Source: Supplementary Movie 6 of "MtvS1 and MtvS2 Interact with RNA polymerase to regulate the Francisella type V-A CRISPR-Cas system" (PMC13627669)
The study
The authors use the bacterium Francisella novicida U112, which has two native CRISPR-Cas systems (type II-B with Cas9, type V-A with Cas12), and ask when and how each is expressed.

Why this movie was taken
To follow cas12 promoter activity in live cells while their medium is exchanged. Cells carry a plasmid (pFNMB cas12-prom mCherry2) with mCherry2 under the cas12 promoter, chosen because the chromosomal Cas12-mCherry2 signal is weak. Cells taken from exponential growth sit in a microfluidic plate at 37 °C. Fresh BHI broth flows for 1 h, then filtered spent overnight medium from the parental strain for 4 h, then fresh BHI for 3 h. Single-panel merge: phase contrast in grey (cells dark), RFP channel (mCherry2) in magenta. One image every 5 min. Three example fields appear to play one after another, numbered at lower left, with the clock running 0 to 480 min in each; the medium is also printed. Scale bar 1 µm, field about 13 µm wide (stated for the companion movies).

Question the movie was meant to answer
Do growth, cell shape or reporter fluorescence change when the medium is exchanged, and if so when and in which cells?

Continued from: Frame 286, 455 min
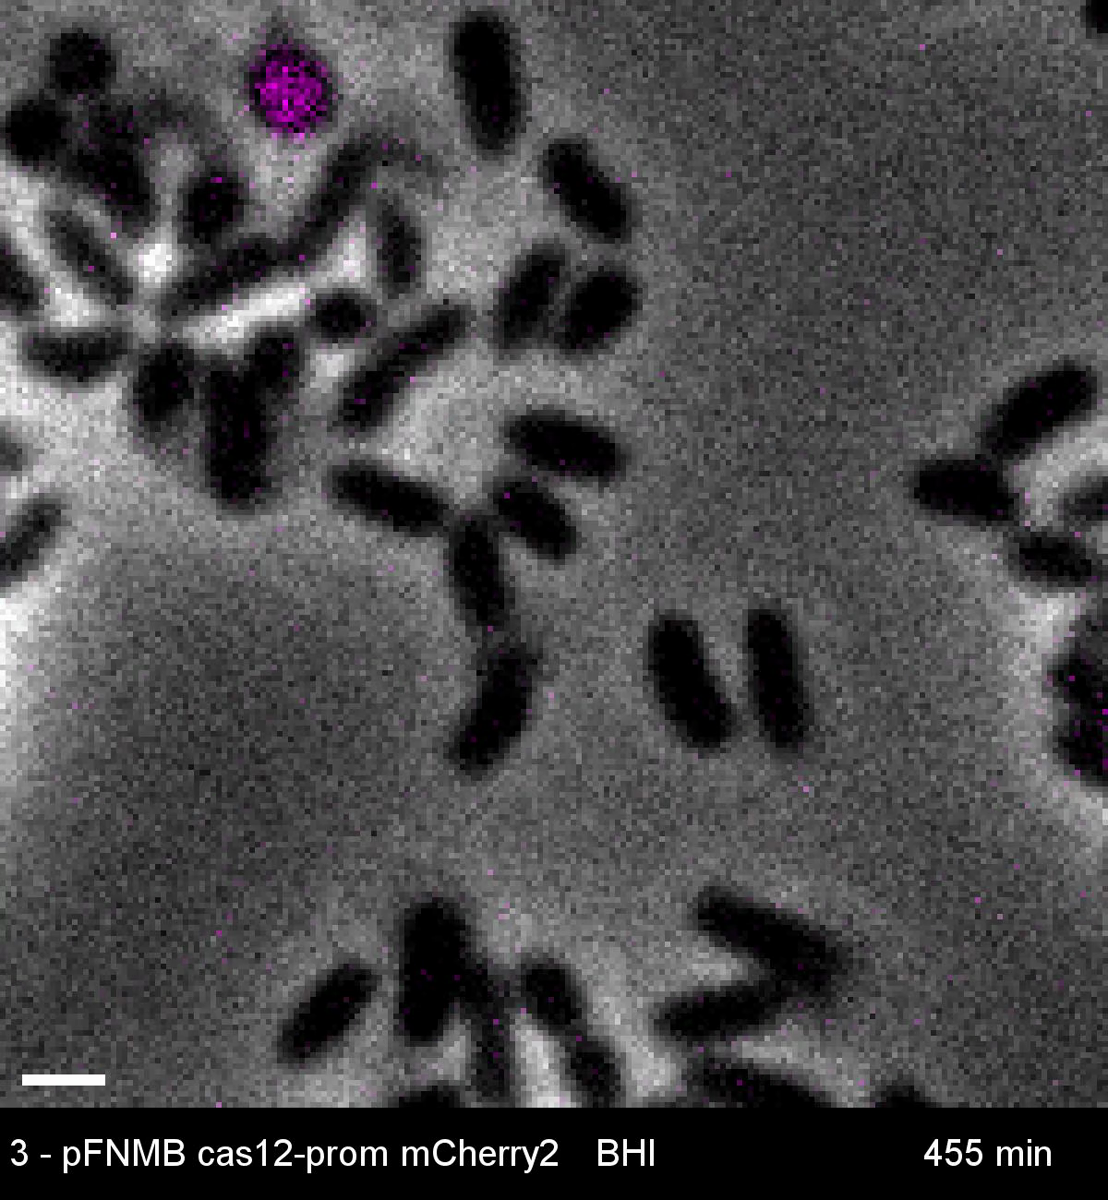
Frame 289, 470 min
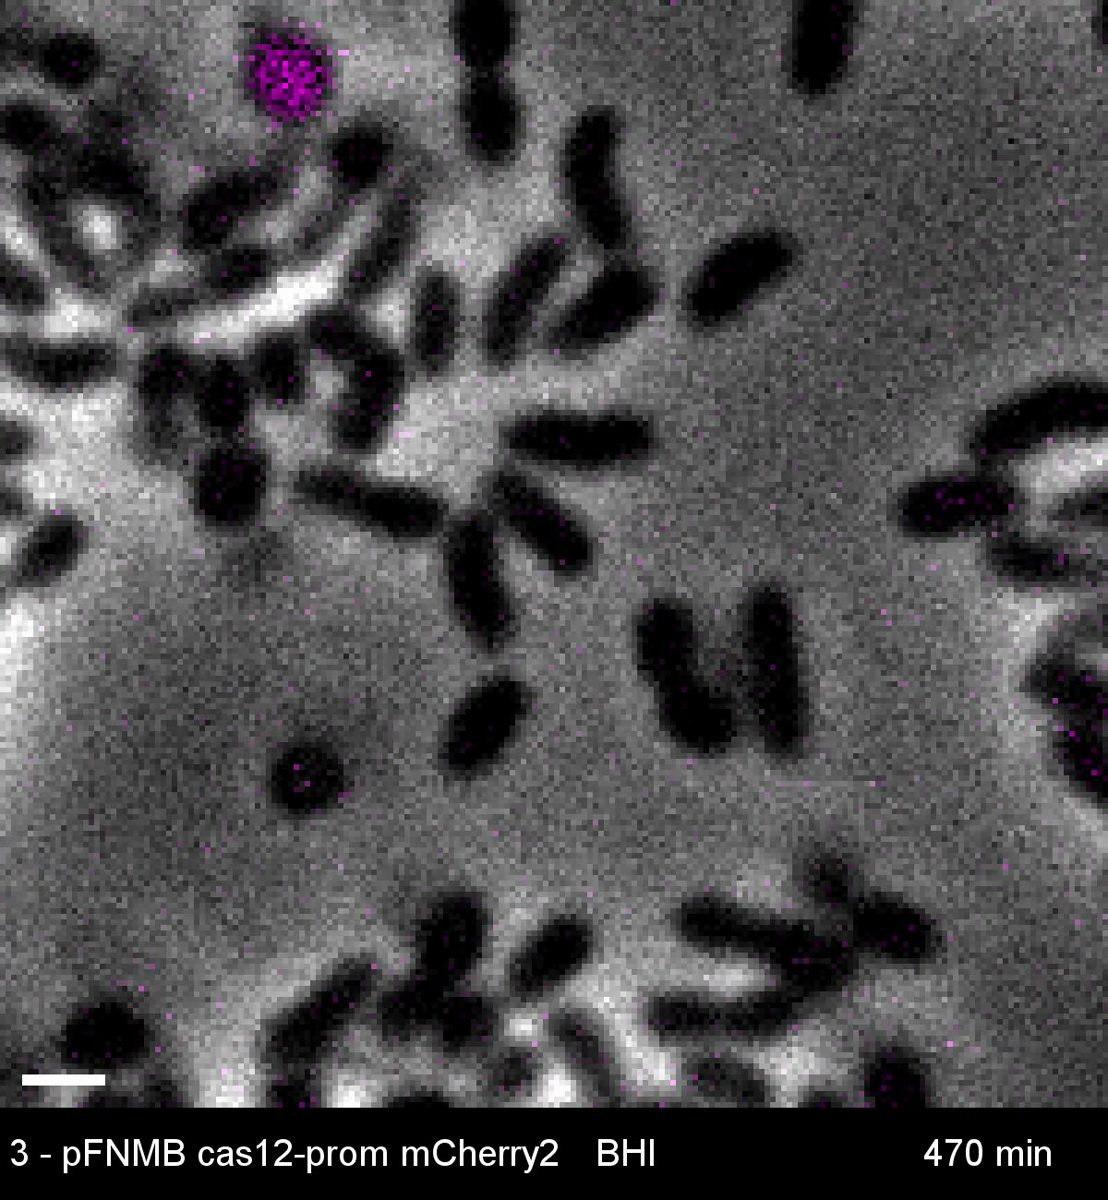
The third field's two states persist: most bacteria grow and divide in BHI, while the compact cell keeps its mCherry2 without dividing. One colony rod, about 2.1 µm long at 455 min, gains a waist by 460, is two daughters by 465, and the lower daughter has swung beneath a neighbour by 470. The rod at the colony's upper edge splits into an end-to-end pair by 470 min. The free parallel pair lengthens from about 1.7 to 2.0 µm, and the left rod begins to hinge at midcell, a doubling time still near 55-60 min. A dark central body also separates by 470 min, and its lower daughter turns into a disc within 5 min, so it probably tipped upright.

The bright cell stays about 1 µm across with no clear fading 170 min after BHI returned. The disc that appears below the colony by 460 min carries only specks, again showing that a round outline alone does not produce strong signal. That disc could be a released daughter or an arrival; the rods that appear to the right of the colony most likely drifted in, so they are not growth.

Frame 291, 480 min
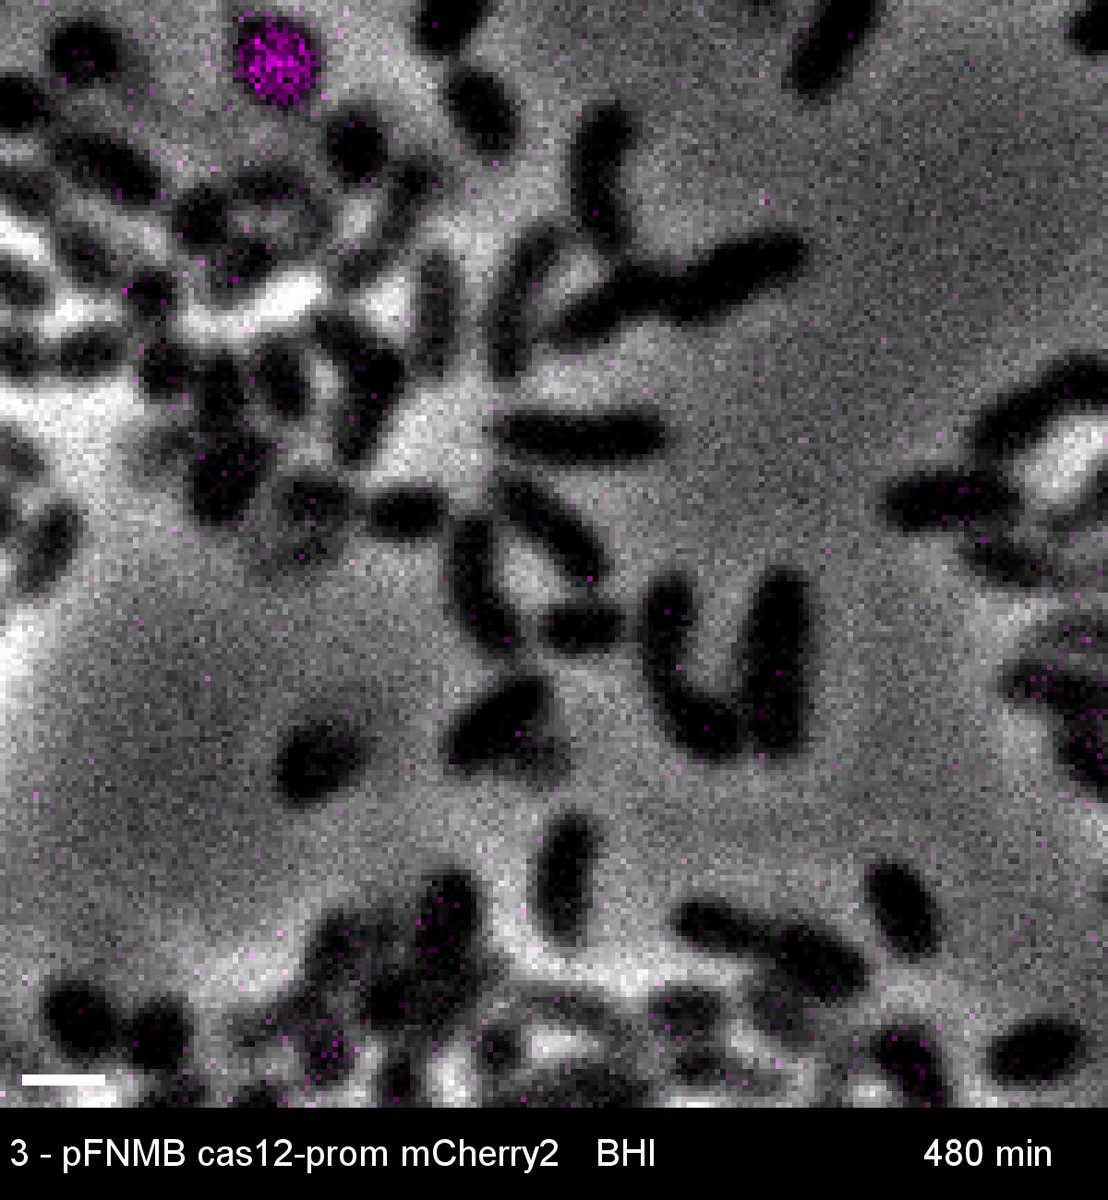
The third field ends with the same split: most bacteria grow and divide in BHI, while one compact cell keeps its mCherry2 without visible division. The rod at the colony's lower edge constricts by 475 min and has parted by 480, its inner daughter tilting out of focus. In the parallel pair, the left rod bends into an L at its septum while its partner lengthens from about 2.1 to 2.3 µm, so doubling time is still near 60 min. The short cell beside them appears as a disc at 475 min and lies flat by 480, so it probably drifted in or tipped.

The dim disc below the colony becomes an oval with one blurred end, fitting an upright cell falling over. The bright cell stays a disc about 1 µm across, undimmed 180 min after BHI returned. Dormancy, nonviability and continued cas12 promoter output all remain possible.

Across the three fields, reporter rises during slowed growth and falls with regrowth; this outlier suggests that loss requires growth, without excluding promoter repression in dividing cells.

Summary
*F. novicida* ties cas12 promoter output, or at least reporter build-up, to growth state. Fluorescence reports plasmid promoter output, not Cas12 protein or activity. In BHI (0-60 min), founders elongate, constrict and divide with mCherry2 near noise. Spent medium (60-300 min) stops growth within about 15-30 min, after a few late divisions. Most rods then round into cocci about 1.0-1.2 µm across, at nearly constant outline area. Reporter becomes faintly visible around 100-125 min, is clear by 155-185 min, and peaks at about 300 min.

Cells respond within about 10 min of BHI returning: cocci lengthen, divide as rods from about 320 min, and signal per cell starts to fall. Most cells approach noise by about 445-450 min and double roughly every 50-65 min. Dilution of stable mCherry2 explains part of the loss, but the displayed signal falls further than growth alone predicts, probably because the display cut-off hides weak signal. One compact cell in the third field stays bright and undivided to 480 min.

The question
Growth, shape and reporter all change with the medium in all three fields. Growth stops by 75-90 min and resumes by about 310 min. Rounding develops over tens of minutes, with area almost unchanged; upright cells in BHI show about half the area and appear or vanish within 5 min. Reporter rises in nearly all tracked cells, unevenly (field 2's unrounded rod stays dim), then fades in growing ones. The exception is field 3's bright cell.

Induction is not proven by this movie alone. With constant synthesis and 55-min doublings, four hours of arrest could raise stable mCherry2 about fourfold by lost dilution. Companion movies of the chromosomal Cas12-mCherry2 fusion argue against that being all: mtvS1 mutants arrest and round without visible signal, and heat-treated spent medium slows growth but leaves most cells rod-shaped and dark. So a heat-sensitive component, rather than nutrient depletion alone, probably drives rounding and expression. Those signals are weak and clipped by display settings, and no constitutive reporter is shown.

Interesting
First, the bright cell neither divides nor dims for 180 min after BHI returns; its signal ends slightly above its 300-min level. It could be dormant, nonviable or still expressing reporter. The mtvS1 mutant also leaves some undivided cocci without signal, so delayed exit does not require reporter expression. I am confident of its persistence, unsure of its cause. Viability staining, longer regrowth and a photoconvertible reporter would separate these.

Second, rods become cocci during arrest and revert on regrowth. Single cells round without dividing, so altered wall growth or remodelling is a likely cause. My confidence in true rounding is high for isolated cells, moderate for the two broadest bodies, which may hold two daughters. Three-dimensional membrane imaging and fluorescent D-amino acids would test it.

Third, neighbouring cells brighten at different times and levels: field 3's upper sister leads its twin at 185 min, and the twin nearly catches up by 265-280 min; field 2's unrounded rod shows about a quarter of its round sister's signal at 300 min. Thickness differs too little to explain this. Variable promoter timing or plasmid dosage could; many *Francisella* plasmids are easily lost (PMC6128221). A chromosomal cas12 reporter paired with a constitutive fluorophore, tracked by lineage, would test it.

